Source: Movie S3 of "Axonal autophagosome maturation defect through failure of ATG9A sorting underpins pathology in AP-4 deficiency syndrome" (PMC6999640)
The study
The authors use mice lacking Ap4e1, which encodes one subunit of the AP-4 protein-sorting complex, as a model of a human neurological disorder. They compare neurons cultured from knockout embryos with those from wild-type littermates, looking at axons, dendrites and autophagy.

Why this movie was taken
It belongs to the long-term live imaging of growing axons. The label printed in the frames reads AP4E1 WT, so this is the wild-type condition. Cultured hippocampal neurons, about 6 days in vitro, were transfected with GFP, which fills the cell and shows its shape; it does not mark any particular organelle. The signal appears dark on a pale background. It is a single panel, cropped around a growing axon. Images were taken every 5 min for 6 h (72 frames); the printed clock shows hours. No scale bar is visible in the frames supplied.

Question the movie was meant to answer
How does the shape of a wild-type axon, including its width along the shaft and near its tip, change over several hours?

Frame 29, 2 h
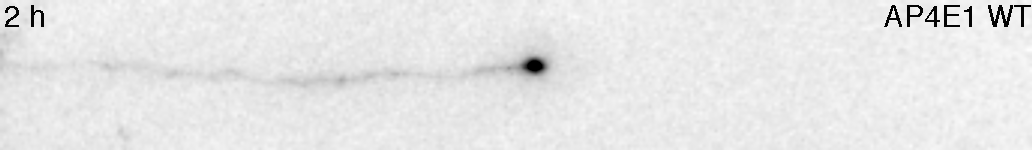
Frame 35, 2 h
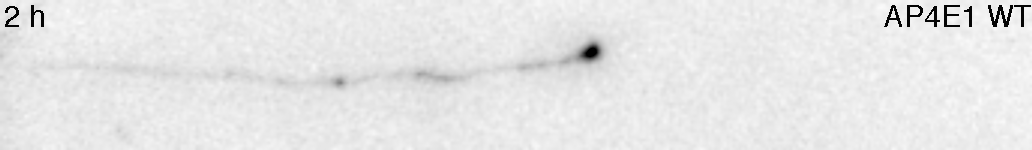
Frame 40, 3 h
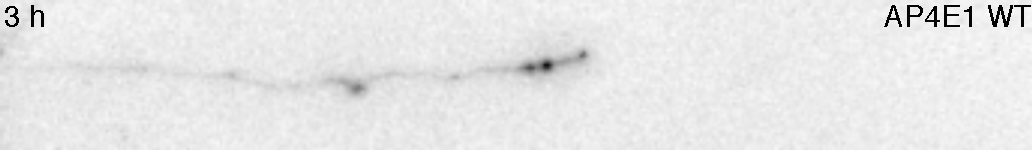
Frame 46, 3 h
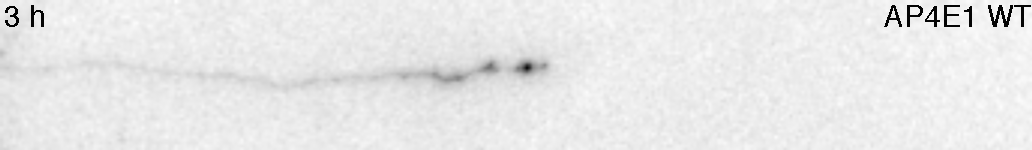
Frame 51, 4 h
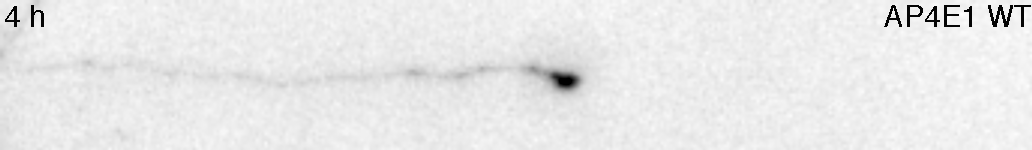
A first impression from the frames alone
Off-axis bulge on the shaft resembles an aborted collateral branch, peaking while the terminal cone is nearly empty. Seen: a faint sideways spur in frame 39 becomes, in frame 40, the strongest shaft thickening near this time. It is centred to one side of the axon rather than on it. In frame 41 it is weaker but the off-axis part is at nearly the same place, and by frame 43 only a broad on-axis thickening remains. The terminal cone has shrunk to a bead during the same frames. Smaller thickenings had appeared close by in frames 31-35. Established: axon branches can start as local actin-rich lateral protrusions, and stalled cones can be accompanied by interstitial branching. Inference: the shaft may attempt a branch when the main tip stalls, with the two sites competing for cytoplasm or actin. The notes read it as a wave or a local protrusive site, not as competition with the tip. One event; coincidence in time is not proof of coupling.

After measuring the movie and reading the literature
Axon side bulge: more likely a passing wave
In one wild-type nerve fibre a brief sideways bulge is real, but a similar one appeared at the same place while the tip was still full and growing, so it looks more like part of a known kind of travelling swelling than a failed branch competing with the tip, though movement of this particular bulge is not proved.

The first reader saw a sideways bulge on a wild-type axon while its growth cone was nearly empty, and suggested an aborted branch competing with the tip.

The bulge is real: one event in one axon. In frame 40 its signal below the axis is 682 against 27 above, with background SD 17.5, and it persists in frame 41. The cone is at its weakest in frame 40. Saturation and repeated frames do not explain it.

The wider record weakens the branch reading. Of three strong one-sided events in 72 frames, one (frame 32) occurs at the same place while the cone is full and the tip advancing; the others are frames 40-41 and 45. An empty tip is therefore not needed. No process grows out. In fairness, the flares do cluster in the retraction: 3 of 13 frames against 1 of 59 outside it, though only 2 of 3 events. Coincidence in time is suggestive, not proof.

After frame 40, thickenings lie closer to the tip: about 429, 461 and 490-515 px in frames 41-43, then 426 to 510 in frames 45-47. Both trains end in the tip mass, after which the cone refills and growth resumes. This resembles the growth-cone-like actin waves of hippocampal neurites, which flare on one or both sides and coincide with cone retraction, merging and re-advance (PMC5741660), and which a volume marker shows as widening (PMC4805541).

How far the evidence goes: tipward motion is significant for frames 41-50 (p=0.004) and 28-50, in windows picked after seeing the data. It is not significant for frames 28-40 or 28-41, the part that contains this bulge (p=0.07, 0.06), nor in the pre-set tile over the site (p=0.31); only 1 of 7 pre-set tiles passes. Site bulges are followed by distal peaks in 5 of 7 frames, but such peaks also follow 6 of 14 frames without one. I therefore put a travelling wave at about 65% for this bulge, a fixed local site at 20% and an aborted branch at 12%. Actin, the cause of the retraction, and where waves start are untested; GFP shows shape only.

Five other movies do not settle it: S4 shows similar thickenings by eye and S5-S8 show too little shaft. The paper mentions transient wild-type swellings and uses this axon in Fig 6a, without describing the bulge or waves in the passages read; Fig 5 is fixed material.

Next step: actin and membrane imaging at 10-30 s in DIV-6 axons.

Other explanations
1. Fixed local protrusive site, flaring on its own or launching waves: about 20%. For: site active in 7 of 22 frames f28-49 at x 335-360; residue there in f41; no direction significance in f28-41. Against: does not explain the trains at x 426-510.
2. Aborted collateral branch in competition with the tip: about 12%. For: off-axis, nearly same x in f40-41, and 2 of 3 strong flares fall in the retraction (3 of 13 frames vs 1 of 59). Against: f32 flare with full advancing cone; no process extends; the displayed sum from x=280 to the tip stays about 1,600-1,800 (/100) in f36-48 and cone loss is matched mostly by the last shaft stretch, not the bulge (cone clipping limits this).
3. Transient WT swelling of the source paper's kind: about 2%. Theirs form at or near the cone.
4. Noise, drift or focus: under 1% (39 background SD, one-sided, two frames).

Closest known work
PMC5741660 (opened), nearest. Same: one- or two-sided flares, 2-3 per hour, cone retraction, merging, enlargement, re-advance. Differs: 1-2 DIV rat neurites, actin label, soma origin, 2-3 um/min.
PMC4805541 (opened): volume marker widens in and behind waves; multipolar stage.
PMC5372798 (opened): mean interval about 29 min per neurite on two-neurite patterns; usually emerge near the soma.
PMC6168249 (opened): fly dendrite actin blobs, about 1 um/min, found at sites that then branch; nearest to the branch idea, but here no branch follows.
PMC13538037 (opened): soma-initiated waves retract then extend neurites before polarisation.
Ruthel and Banker (1998, 1999) and Flynn et al. (2009): only as cited in these papers.
Left as new: at most an apparent mid-axon origin in one DIV-6 axon.

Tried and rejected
Tip competition: weakened by the f32 flare, but the timing count leans its way. Soma-side arrival: not found (p=0.30). Direction in f28-40/41 alone: not significant (p=0.07/0.06). Pre-set tiles: 1 of 7 significant; site tile p=0.31. After recovery (f51-72): p=0.92; early shaft f8-24: p=0.06. Distal peak after site bulge 5 of 7 vs 6 of 14: no clear difference. My first draft treated the f28-50 result as covering the f40 bulge; that was too wide. KO off-axis measurement not attempted, because stationary swellings and a crossing neurite confound it.

